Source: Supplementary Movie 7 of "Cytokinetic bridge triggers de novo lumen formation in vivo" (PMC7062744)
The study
The authors film Kupffer's vesicle (KV), the left–right organizer of living zebrafish embryos. Its cells pass through a rosette stage before the organ has a fluid-filled lumen. They ask what cell division, and the cytokinetic bridge that joins daughter cells after division, have to do with this.

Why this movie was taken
It compares an unablated control embryo (top panels) with an embryo in which a laser was aimed at one centrally located KV midbody, the structure within the cytokinetic bridge (bottom panels). Both are Tg(sox17:GFP-CAAX), marking KV cell membranes (grey at left, magenta in the merge at right), and express mKate-MKLP1, a midbody marker (cyan, merge only). Spinning disk confocal, live; embryos mounted in agarose. The printed clock runs from -36 to 216 min; 0 min is the apical clustering stage and, in the bottom embryo, the time of ablation. The methods give one z-stack every 2 min after ablation; the interval between movie frames is not stated. The top row is black in the last frame and the bottom row in the first, presumably because the recordings cover different times. No scale bar is visible in the frames seen.

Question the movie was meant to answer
Does a lumen form in KV, and when, in the embryo with an ablated midbody compared with the unablated one?

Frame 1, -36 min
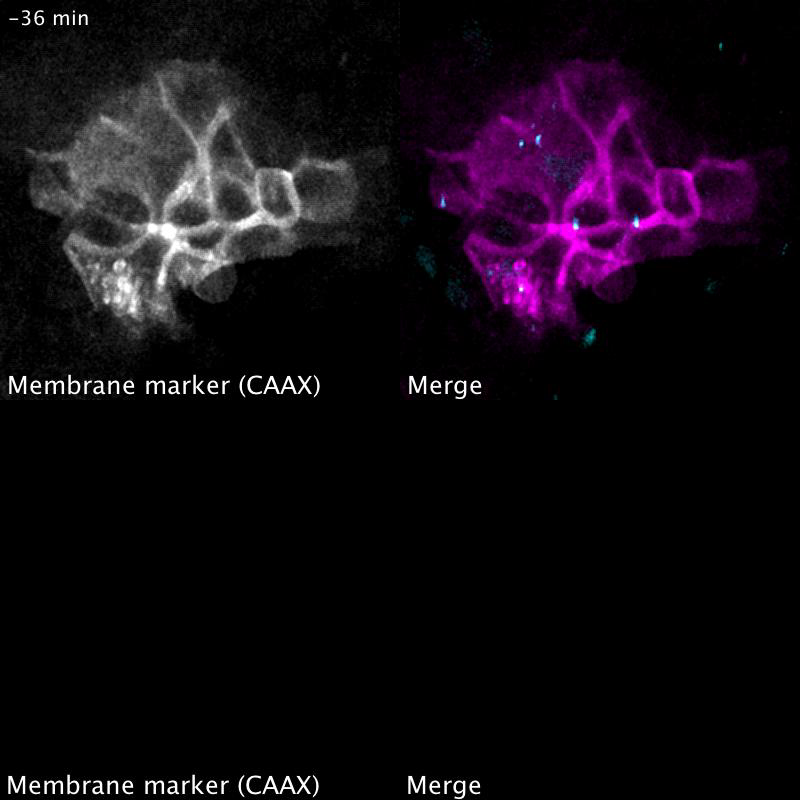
Kupffer's vesicle is being assembled from sox17-positive cells, descendants of the dorsal forerunner cells, and in the control embryo they are still a solid cluster. From other work, these cells become epithelial, gather their apical sides into rosettes and open a lumen between them. Chloride-driven fluid secretion expands it, and motile cilia then drive the flow that sets left–right asymmetry. Cells that divide during assembly stay joined for a time by a cytokinetic bridge, with MKLP1, a kinesin-6 motor protein, concentrated at its midbody. In cultured epithelia, midbodies mark where apical vesicles are delivered and the lumen starts. Removing one central midbody therefore asks whether the bridge helps build the lumen here.

The control cells are already organizing: several taper toward a shared, membrane-rich focus, and a bright line of contacts runs from it to neighbouring cells, so clustering is probably not yet complete. MKLP1 puncta sit near this focus and along the line, consistent with bridges lying where apical surfaces will meet; others lie farther out. The dark spaces look like cell interiors rather than lumens. One cell next to the focus is packed with membrane-rich vesicles, perhaps endosomes or a sign of stress. The embryo to be ablated is not yet shown.

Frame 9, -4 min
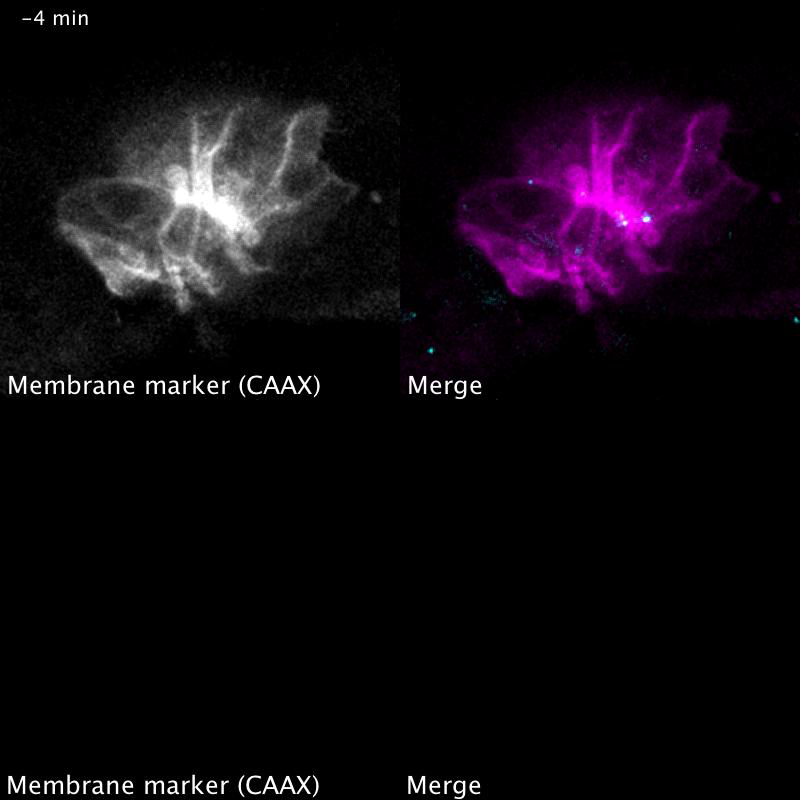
The control KV cells have drawn their apical ends together into what looks like a single rosette, close to the clustering stage that defines 0 min. The small, polygonal arrangement is replaced between -32 and -28 min by a compact membrane-rich patch, abruptly enough that a shift of optical plane may contribute. The patch then lengthens into a bar with lateral membranes radiating from it and wedge-shaped cells narrowing toward it. Apical constriction and contact remodelling probably drive this. The patch's intensity could combine crowded membranes with vesicles delivered to the apical side; in other work, Rab11 becomes concentrated at the apical side during KV rosette formation and is needed for CFTR delivery there [PMC10212091].

The midbodies gather with the apical ends. Four MKLP1 puncta form a row along the future bar at -28 min, spanning well over a third of the cell group's length; the row shortens to about a quarter of that span by -4 min, leaving two bright puncta close together at one end of the bar. Bridges are probably being pulled or rotated inward, although some puncta may have left the plane. In other KVs, bridges likewise come to point at the rosette centre [PMC12148018]. Position alone does not show that they organize it. No lumen is resolved; the small rounded membranes beside the patch could be blebs or large vesicles.

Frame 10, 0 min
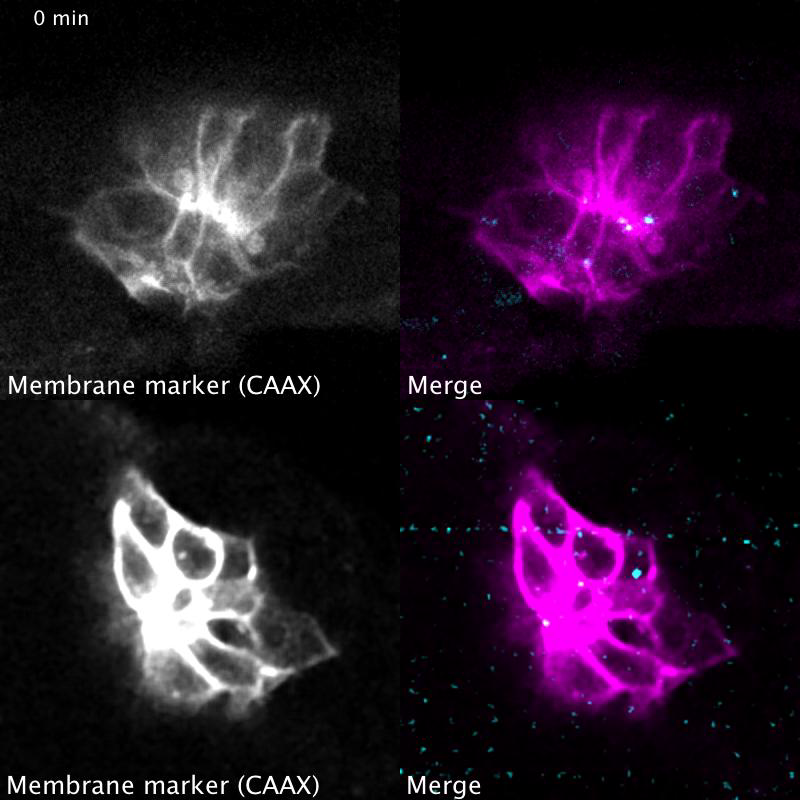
The control KV cells are holding their rosette at the clustering stage: the apical bar persists, lateral membranes fan out from it more distinctly, and the MKLP1 pair stays at the same end. Midbodies that remain there for minutes are probably anchored at the apical side, by retained bridges or as remnants. Still no lumen is resolved.

The embryo for ablation now appears, and its cells have clustered too, with wedge-shaped cells narrowing toward a membrane-dense centre near one side of the group. Both organs therefore start from a broadly similar stage. The small dark gap within that centre could be a thin slice of a cell or an early space; the saturated membrane signal prevents a decision.

Two MKLP1 puncta overlap this membrane-rich region, but much of the scattered signal, including the straight row of spots, is probably noise. I cannot tell which midbody was targeted or whether its bridge is already cut. The cells show no obvious rupture.

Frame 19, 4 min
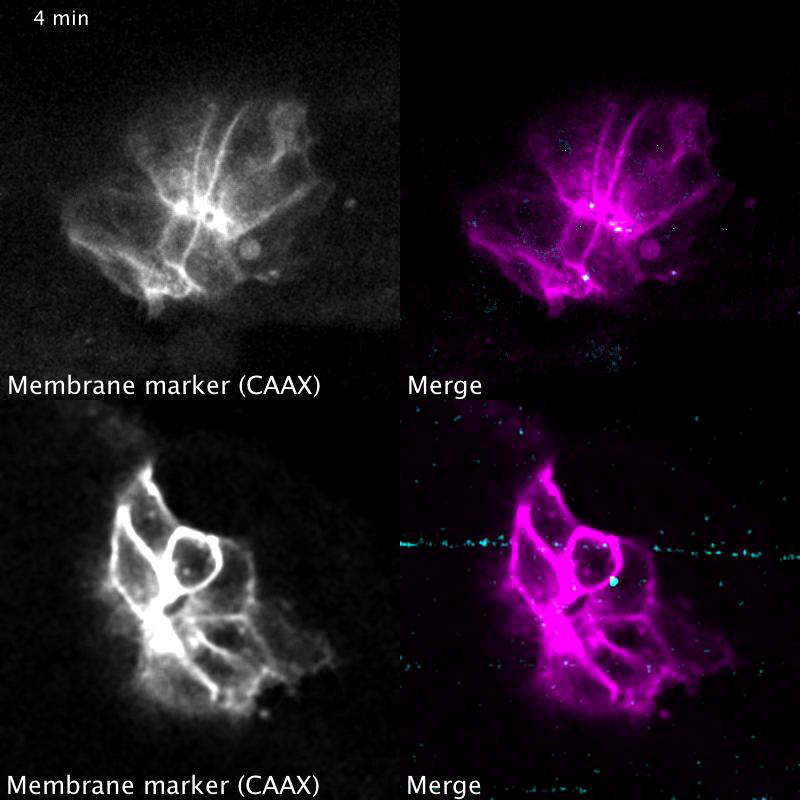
The laser has hit the MKLP1-marked midbody at the outer edge of the membrane-dense centre, which settles which one was targeted. Its punctum is lost right after the shot, and the membrane signal in a band through the centre falls to about a fifth, while walls away from the site lose less than a tenth. Two other puncta survive, one beside the round cell and a larger one in the cell next to it, so the hit was fairly local. Faint specks follow near the site but are hard to tell from noise, and loss of the punctum alone cannot separate a severed bridge from bleached mKate.

GFP-CAAX returns quickly: the band is back to roughly three quarters in the last frame still labelled 0 min and is near its earlier, saturated level by 4 min. Such speed fits lateral diffusion of unbleached marker, perhaps with membrane resealing. The cells remain clustered, so the rosette has not immediately fallen apart. The dark sliver below the round cell lies where a gap was present before the shot, so the laser did not create it, though bleaching made it look darker; it could be a thin cell slice or a small space. Cells at the far side look ragged, with small blebs, possibly from stress or a plane shift.

The control keeps its rosette, with MKLP1 along the apical bar. A pinpoint dark spot there is too small to call a lumen.

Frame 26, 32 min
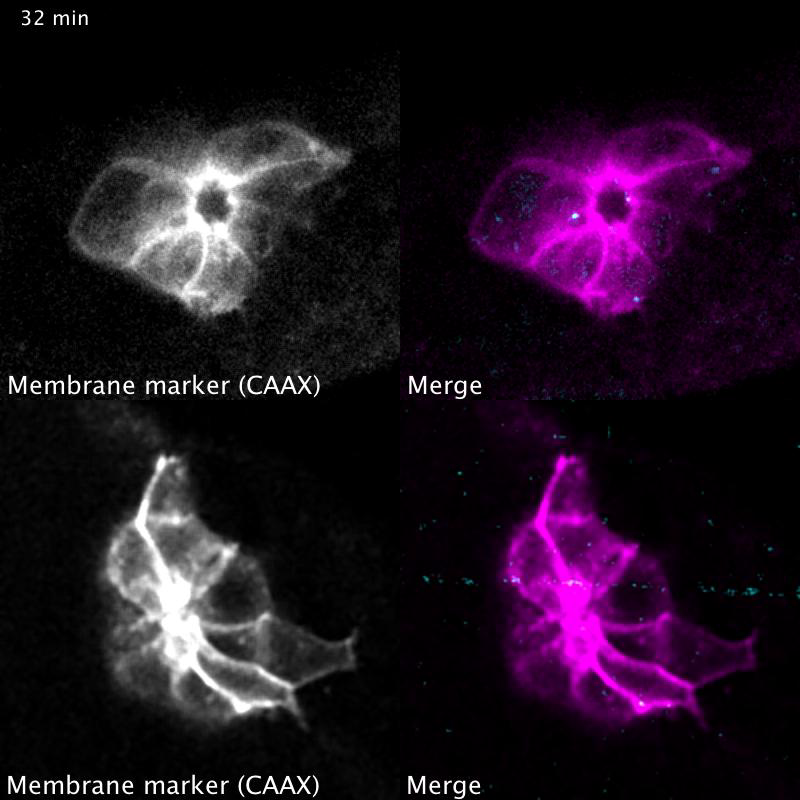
The control KV has opened its lumen: a narrow dark slit lies at the apical centre at 16 min, a small space replaces it by 20 min, and by 32 min it has widened into one round cavity with a membrane-rich rim. Cells wedge around it with lateral membranes radiating outward, so the rosette opened at its apical focus without coming apart. The rounded growth suggests fluid pressure, probably from CFTR-driven chloride secretion, plus added apical membrane. MKLP1 puncta ring the space as it appears, which fits midbodies marking the opening site. From 24 to 32 min one punctum stays right at the luminal edge, probably a midbody left at the apical surface; another recording from this study shows a midbody ending up inside the opening lumen. The other puncta near the rim are lost through removal, bleaching or plane change.

The cells of the ablated embryo remain clustered and even pull into a star-shaped centre by 20–28 min, yet no comparable lumen opens. The dark sliver below the round cell, present since before the shot, narrows and is essentially closed by 16 min, which argues against a stable lumen. At 32 min the centre looks mottled, perhaps from vesicles or tiny gaps. The ragged far-side cells regain clear borders, making general cell death a less likely explanation. The result suggests delayed opening, but the embryo's own pace could differ.

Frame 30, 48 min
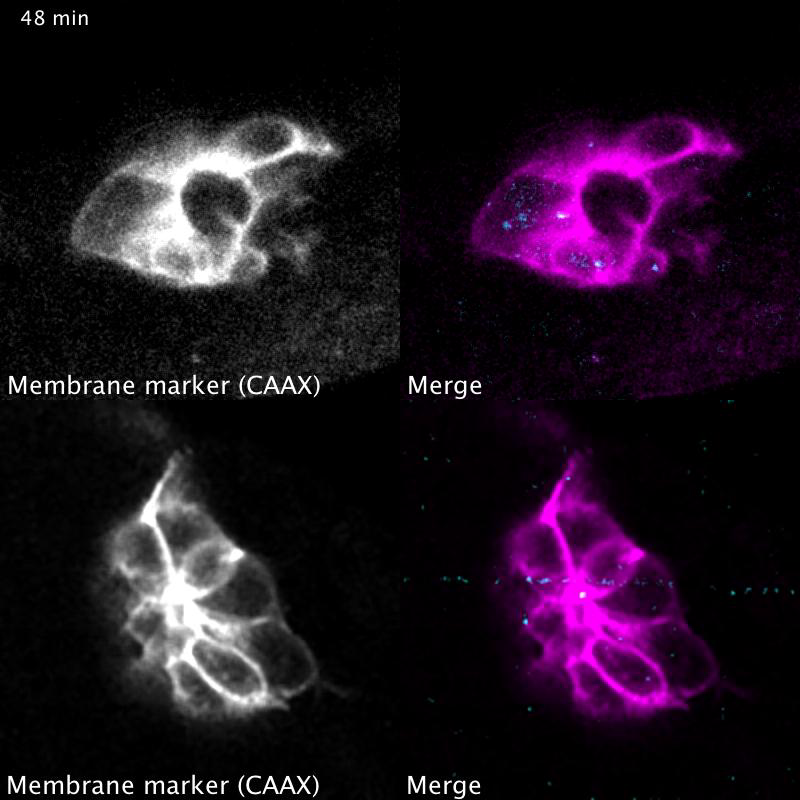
The control KV is inflating its lumen, which nearly doubles in width by 48 min while keeping a rounded outline. The growth is uneven: the cavity barely changes from 32 to 36 min, enlarges most between 36 and 44 min, then slows, though a moving optical plane could exaggerate the step. Fluid entry is probably driving this, with apical membrane added to keep pace. The whole cell group barely widens while the lumen goes from about a seventh to a quarter of its length, so the cavity gains room partly as the cells beneath it shorten and their wedge shapes blur, a step from rosette toward a thin epithelial wall. A small membrane tag projects into the lumen at 48 min, perhaps a bleb or a cell apex caught obliquely. The MKLP1 punctum at the luminal edge is last seen at 36 min and the rest lie away from the rim, so continued expansion does not visibly need midbodies there.

The ablated embryo's cells keep their rosette but still open no comparable lumen. Outer cells lose their pointed tips and round up, while the centre stays membrane-dense with only slit-like dark gaps. An MKLP1 punctum sits there at 36, 44 and 48 min, probably a surviving midbody or recovered mKate, so this centre is not midbody-free.

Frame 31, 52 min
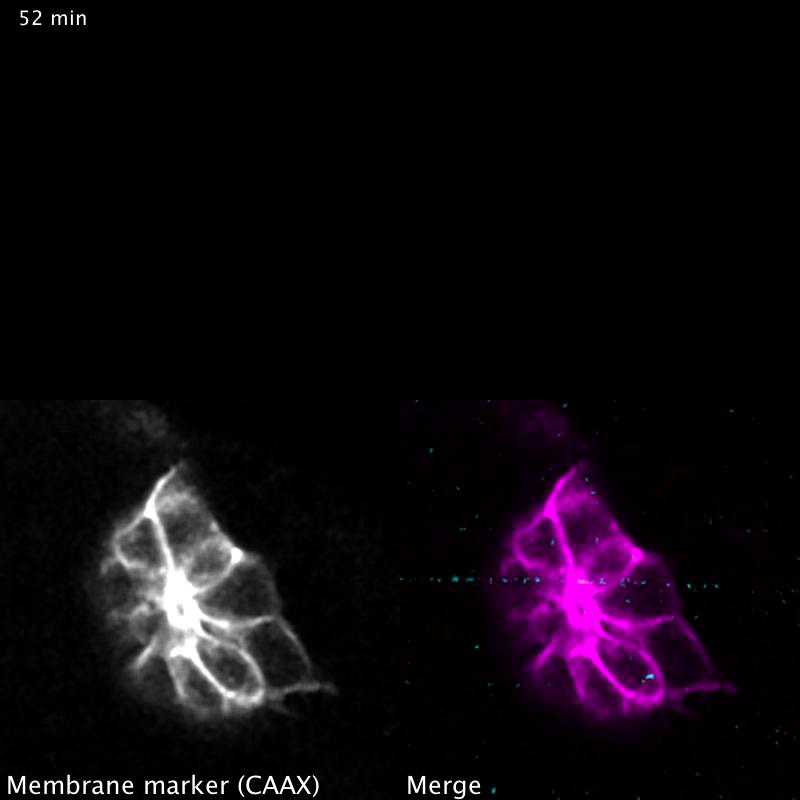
The ablated embryo's cells tighten their rosette around a tiny gap at its apical focus. By 52 min the membrane-dense centre is more compact, lateral membranes radiate from it like spokes, and one small dark spot ringed by membrane remains. It lies where the main slit was at 44 and 48 min, so it has now lasted several frames rather than just appearing, but it is shrinking slightly, not opening. This could be a nascent lumen that has stalled, or a narrow cell apex cut across. At best its area is about 2% of the control cavity's at 48 min, and smaller even than the control's first slit at 16 min, so opening remains delayed relative to that embryo.

An outer cell again extends a pointed process, so the rounding I noted at 48 min was transient or a plane effect. The central MKLP1 punctum is no longer distinct, while a new spot lies within an elongated outer cell and cannot yet be called a midbody.

The control recording has ended, so its lumen can no longer be followed for comparison.

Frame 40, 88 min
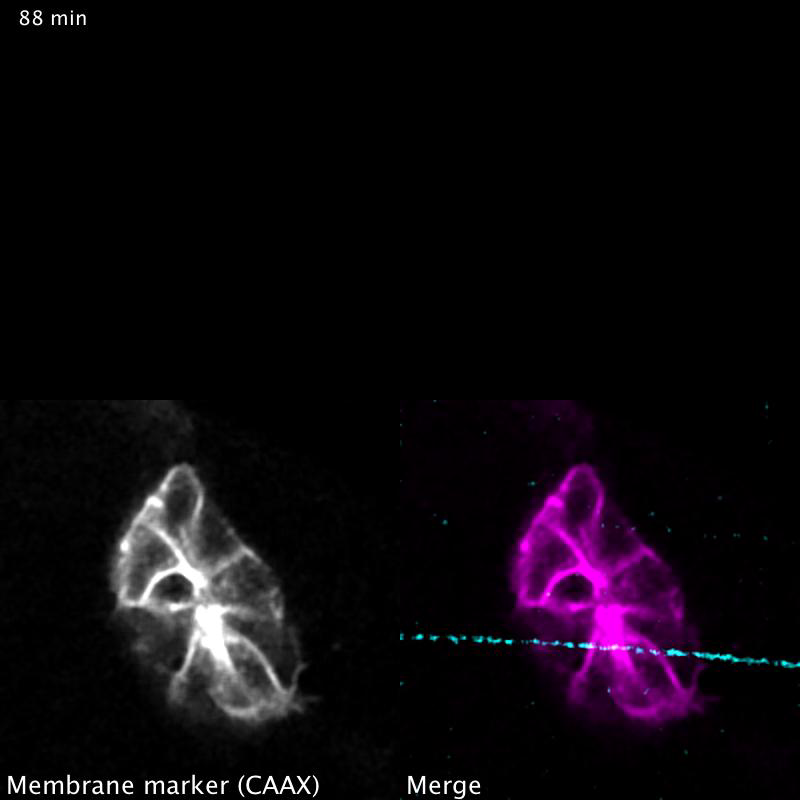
The ablated embryo's cells still hold their rosette, but they have not inflated a central lumen. The tiny gap at the apical focus neither grows nor closes up to 68 min: it stays in the same place as a small spot or slit, no larger than at 48 min. An opening may therefore have begun and stalled, although a narrow cell apex would look similar. Its fate is lost between 68 and 72 min, when the whole view shifts, brightens by more than half and changes many outlines at once, probably through refocusing. Afterwards the focus is a dense bar with no gap resolved, and by 88 min it narrows at a waist, perhaps as the cells on either side rearrange their contacts.

At 72 min a rounded dark space with a membrane-rich rim lies beside this bar, and it persists to 88 min. Its dark interior and apical position could mean a small, off-centre lumen. However, it first appears with that change of view and occupies the place of a wedge-shaped cell seen at 68 min, so it is more likely that cell in another plane, or a large vacuole. It shrinks a little rather than enlarging, unlike the control's inflating cavity.

An MKLP1 punctum is visible again at the apical focus at 60 min, where it sat at 48 min, so a midbody probably remains there. After 72 min a continuous line that extends beyond the embryo, an artefact, crosses the bar and hides any punctum beneath it.

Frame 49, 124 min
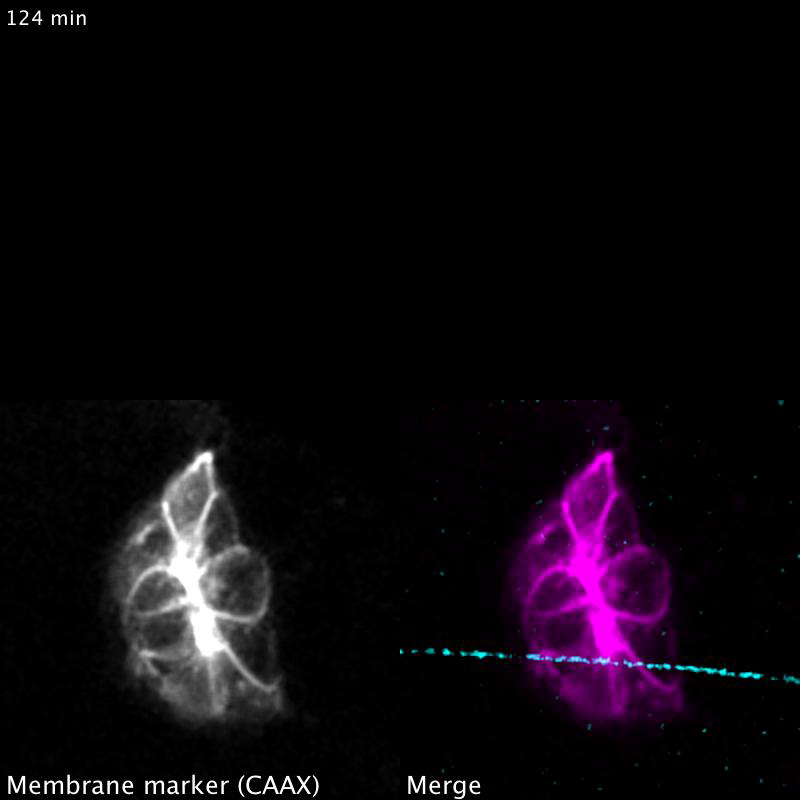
The ablated embryo's cells have extended their apical focus into one continuous bar, but still open no lumen two hours after the laser shot. The waist seen at 88 min fills in by about 92–100 min, and cells now line both sides of the bar, their lateral membranes meeting it. Clustering and apical polarity are therefore probably largely intact, with the failure lying in separating or inflating the apical surfaces. Apical vesicles may be accumulating without fusing, although crowded membranes could look the same, and the saturated signal could hide slit-like gaps.

The rounded dark space I considered a possible off-centre lumen now looks like a cell: by 100 min it is about the size it was at 72 min, becomes wedge-shaped and gains an interior signal like its neighbours'.

Opposite it, a large cell extends small outer protrusions at 100–120 min, then rounds smoothly by 124 min. It could be nearing division, but none is seen. One MKLP1 spot sits on the bar at 96 and 100 min and is gone by 104 min; lasting two frames at one place makes noise less likely, so it may be a midbody that left the plane.

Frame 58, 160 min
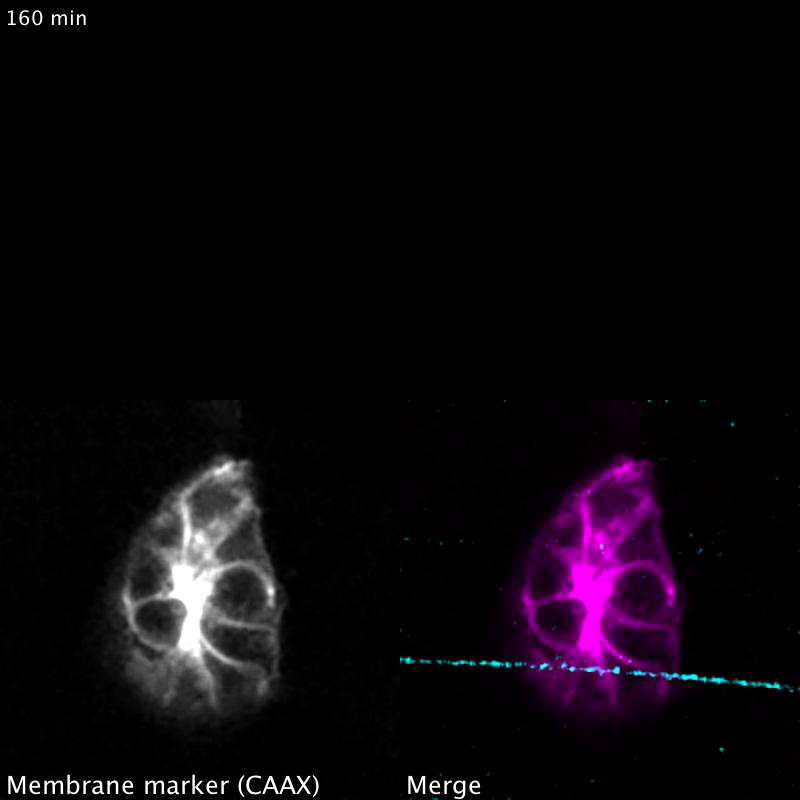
The ablated embryo's cells still hold their shared apical focus but open no lumen by 160 min, long after the control began at 16–20 min. The focus stays plastic: by 132 min the bar resolves into two dense patches with a weaker stretch between them, is continuous again by 140 min, and is shorter and thicker at 160 min. Cells are probably still remodelling their apical contacts without separating them, although the abrupt change after 156 min, when several outlines sharpen together, may partly be a plane shift. Persistent attachment of lateral membranes to the bar makes loss of the rosette an unlikely cause of the failure.

The large cell I thought might be nearing division is still rounded at 160 min, with no division seen; the dark interiors beside the bar look like cells. Mottled membrane at the end near the pointed cell could be vesicles or obliquely cut borders, and the MKLP1 spot there cannot be told from noise.

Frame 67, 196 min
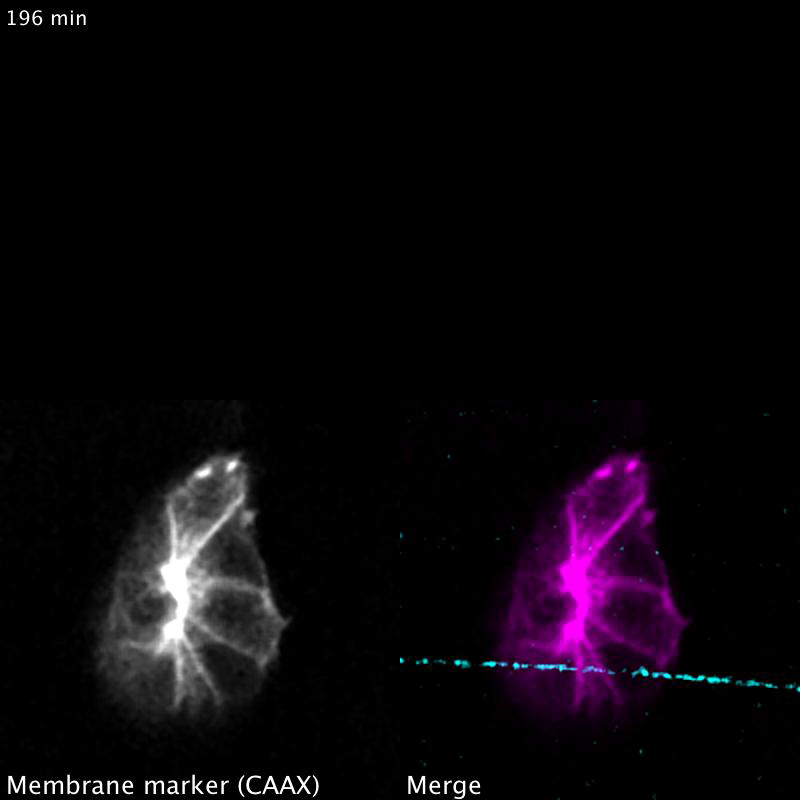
The ablated embryo's cells keep their apical ends joined but still open no lumen at 196 min, about three hours after the shot. The apical bar thins into a narrow, slightly beaded line with dense patches at both ends, while lateral membranes still radiate from it. The cells are probably compacting or redistributing apical membrane without separating the surfaces, though a lower optical plane or fading GFP could add to the thinning. No dark space opens between the patches.

The large rounded cell flattens by 164 min, blurs at 172 min, and from 180 min a wedge-shaped cell occupies its place. It either relaxed into a wedge or left the plane as a neighbour filled in; no furrow or daughter pair supports division. Nearby, a brief outer protrusion at 180 min and a pointed corner at 196 min suggest the basal edges remain motile, so these cells are probably alive. The cell borders on the opposite side blur by 196 min, probably from tilt or drift. MKLP1 remains uninformative.

